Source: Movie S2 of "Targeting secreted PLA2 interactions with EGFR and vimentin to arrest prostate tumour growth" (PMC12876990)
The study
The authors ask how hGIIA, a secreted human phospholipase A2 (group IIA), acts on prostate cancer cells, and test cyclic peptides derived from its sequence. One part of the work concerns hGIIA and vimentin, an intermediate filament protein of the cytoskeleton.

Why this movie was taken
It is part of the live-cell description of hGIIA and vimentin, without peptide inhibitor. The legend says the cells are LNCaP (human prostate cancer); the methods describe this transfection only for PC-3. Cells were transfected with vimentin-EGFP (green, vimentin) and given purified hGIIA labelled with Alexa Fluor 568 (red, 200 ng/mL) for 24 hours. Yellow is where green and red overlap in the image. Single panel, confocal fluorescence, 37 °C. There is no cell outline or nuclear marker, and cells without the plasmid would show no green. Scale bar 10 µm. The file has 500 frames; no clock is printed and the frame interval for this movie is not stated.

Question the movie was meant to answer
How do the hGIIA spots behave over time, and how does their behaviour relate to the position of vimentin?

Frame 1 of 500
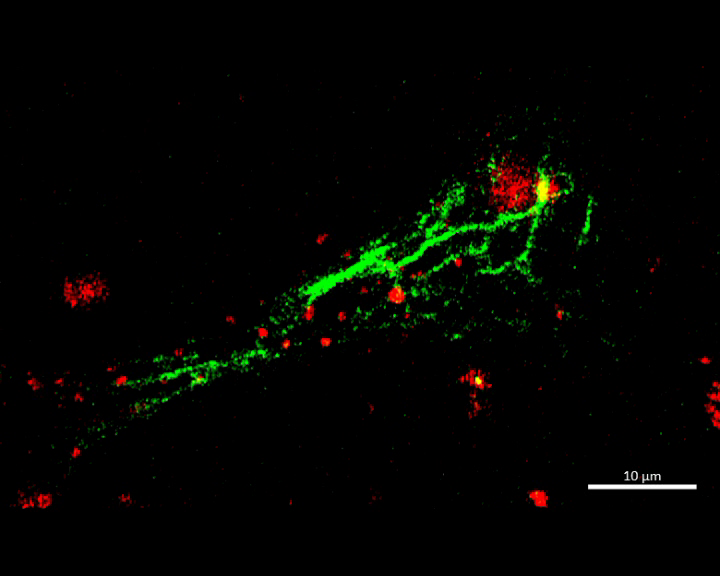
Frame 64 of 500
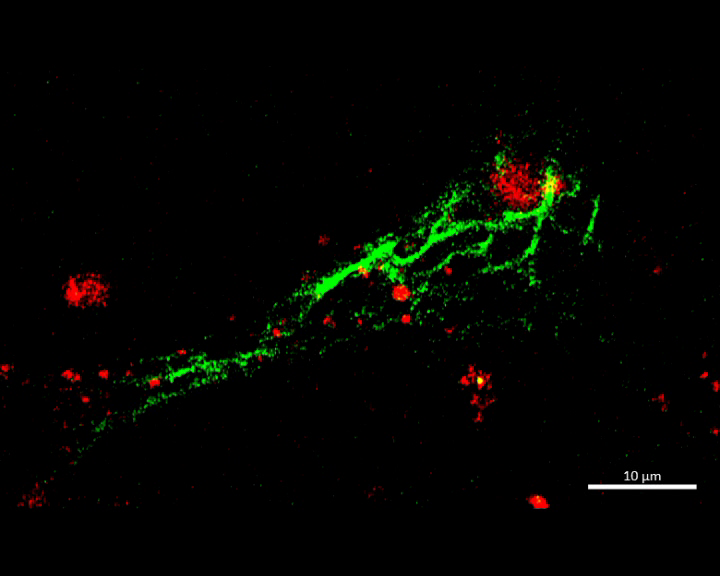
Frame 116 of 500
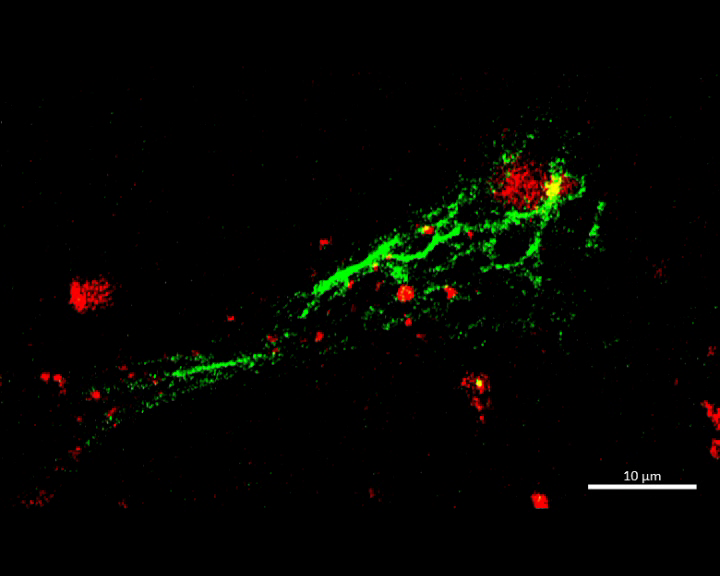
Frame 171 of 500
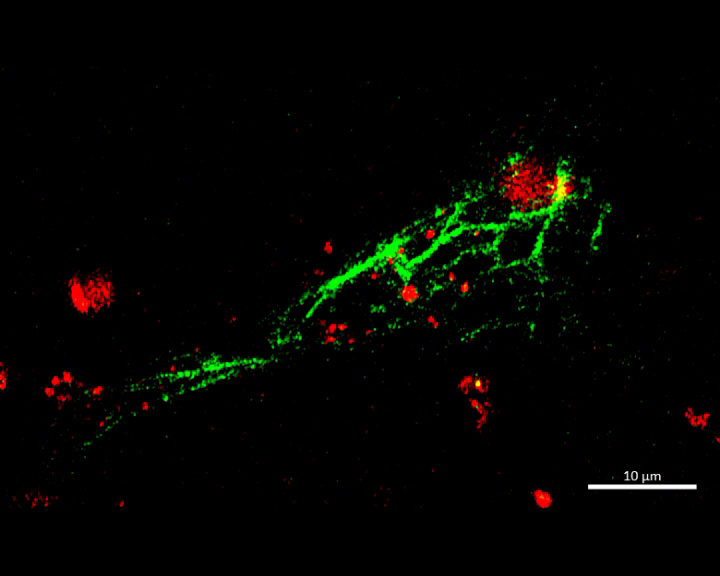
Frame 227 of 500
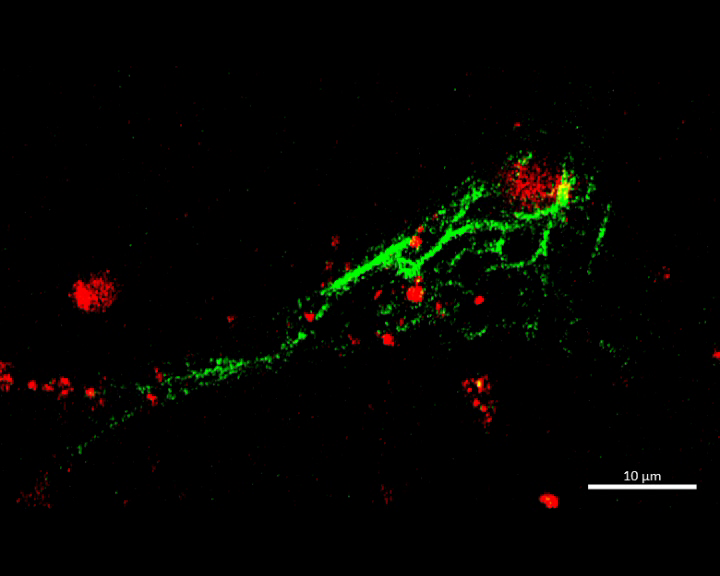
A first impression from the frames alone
A small hGIIA spot is retained through the whole movie without touching visible vimentin, and still moves with the cell. Seen: a spot or tight cluster is present beside the bundle's outer flank in nearly all sampled frames, without runs, and creeps smoothly about 2.5-3 µm toward the branched end. Remote hGIIA clusters shift only about 1-2 µm in roughly the same direction. The notes used only remote clusters as stationary controls, and those may lie outside this cell. Inference: this spot is probably in the same cell, so long retention and co-movement can occur without visible vimentin contact. That weakens vimentin tethering as the general explanation. Unlabelled endogenous vimentin, cortical actin or plasma membrane attachment could hold it.

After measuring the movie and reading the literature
Persistent hGIIA speck probably lies outside the cell
One red enzyme speck really does stay about 2-3 µm outside the vimentin bundle for the whole film and creep about 2.6 µm, but it sits just beyond the visible cell body and does not keep pace with it, so it cannot show whether vimentin holds such specks inside cells.

What cannot be tested comes first: no membrane label, z-stack or total-vimentin stain exists for this film, so whether the spot is inside the cell is inferred. The claim concerns one spot, in one cell, in one film.

The observation is real. A red hGIIA spot lies beside the outer flank of the vimentin bundle in 500 of 500 frames, never touches visible vimentin (median 3.1 µm from the bright bundle, 2.4 µm from the faintest green), and creeps about 2.6 µm toward the branched end. Seven fixed specks do not move, so this is not drift. The creep is interrupted by a 0.75 µm hop toward the bundle and back.

The inference "probably in the same cell" is not supported. Averaging brings out the cell body as haze. With every frame centred on the spot, the haze and the territory of moving red vesicles end about 1 µm short of it. Outward, red falls to empty-field level without a plateau, much as around a lab-fixed spot beside the same bundle. The network and the large in-cell spot travel 3-5 µm slightly upward; the flank spot travels less, and downward.

Several measurements pull the other way. The spot moves, while debris does not. Six other isolated objects move in its direction, but only two by a similar distance, and they could be vesicles in unlabelled neighbours. One object outside the mask clearly moves with the network. Background around the spot is slightly above the far field, and some gaps inside the cell are nearly as dim, so a thin margin could escape notice. Its wobble correlates weakly with the right-hand network. I lowered the probability accordingly.

Off-cell hGIIA is expected in this system. The paper describes surface aggregates on LNCaP and PC-3 cells, Fig. S5a shows hGIIA-positive material away from the cell bodies, and S1 has four persistent red objects at or just outside its vimentin rim.

I commit to a deposit or remnant outside the cell body at about 62%; retention within this cell without vimentin gets about 20%. What holds or pulls the spot is untested. Even on the first reader's reading, one spot would say little against the authors, who report slower average speed with vimentin rather than vimentin as the only restraint. The practical lesson is that a membrane label is needed before a vimentin-negative spot here is counted as cytoplasmic.

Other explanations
(a) First reader: vesicle in the same cell, in an unseen thin margin or at cortex/plasma membrane, held without vimentin; about 20%. For: it moves, roughly along the cell axis; weak correlation with the right network; one object outside the mask does move with the network. Against: no haze plateau, almost no vesicle traffic at the spot, motion slower than and differently directed from the cell.
(b) Vesicle in an untransfected neighbour or its thin process; about 12%. For: 6 other isolated objects move the same way; cells without plasmid show no green. Against: no red haze or runs around this spot.
(c) Same cell, held by unlabelled endogenous vimentin; about 5%. Not testable here.
(d) Drift or image artefact; under 1%. 7/7 fixed specks stay put.
Lead only: detrended x motion correlates with a spot 24 µm away (r 0.71, phase-random p 0.001), but this pair was chosen after viewing 28 pairs, so corrected p is about 0.03.

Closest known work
PMC12876990 (source, opened): hGIIA surface aggregates in text and off-cell hGIIA-positive material in Fig. S5a. Same: hGIIA outside the cell body. Differs: not tracked over time. Left as new: only the 500-frame track of one such spot.
PMC7650580 (opened): vimentin restrains caveolin-1 vesicle motility in U2OS, with live imaging and vimentin knockout. Same question of vimentin as restraint; differs in cargo and in vesicles being inside the network.
PMC13222947 (opened in part): hGIIA-vimentin axis in lipid droplets of prostate cancer cells; nothing on retention outside vimentin in the passages read.
PMC11473597 (abstract only): migrasomes on retraction fibres, a possible form of remnant beside a cell.
PMC8316374 (abstract only): SNX19 tethers endolysosomes to ER, a vimentin-independent restraint.

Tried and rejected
Stage drift: rejected, 7/7 fixed specks still. Spot swapping: not seen, continuous kymograph. Spot riding on the bundle or the large spot: not supported in x (r -0.12 to 0.09); y up to 0.25. Visible fibre to the bundle: none seen in mean images, but the inward side overlaps cell light and cannot exclude one. Earlier claim that in-cell gaps are five to ten times brighter: narrowed, since smaller windows gave only 2-3 times in red. Census: 52 peaks, of which 15 gave clean tracks; the rest were lost or jumped between vesicles, mostly in the left arms. S1 mask swallowed the rim objects, so they were re-measured singly; two faint tracks wandered and were discarded.

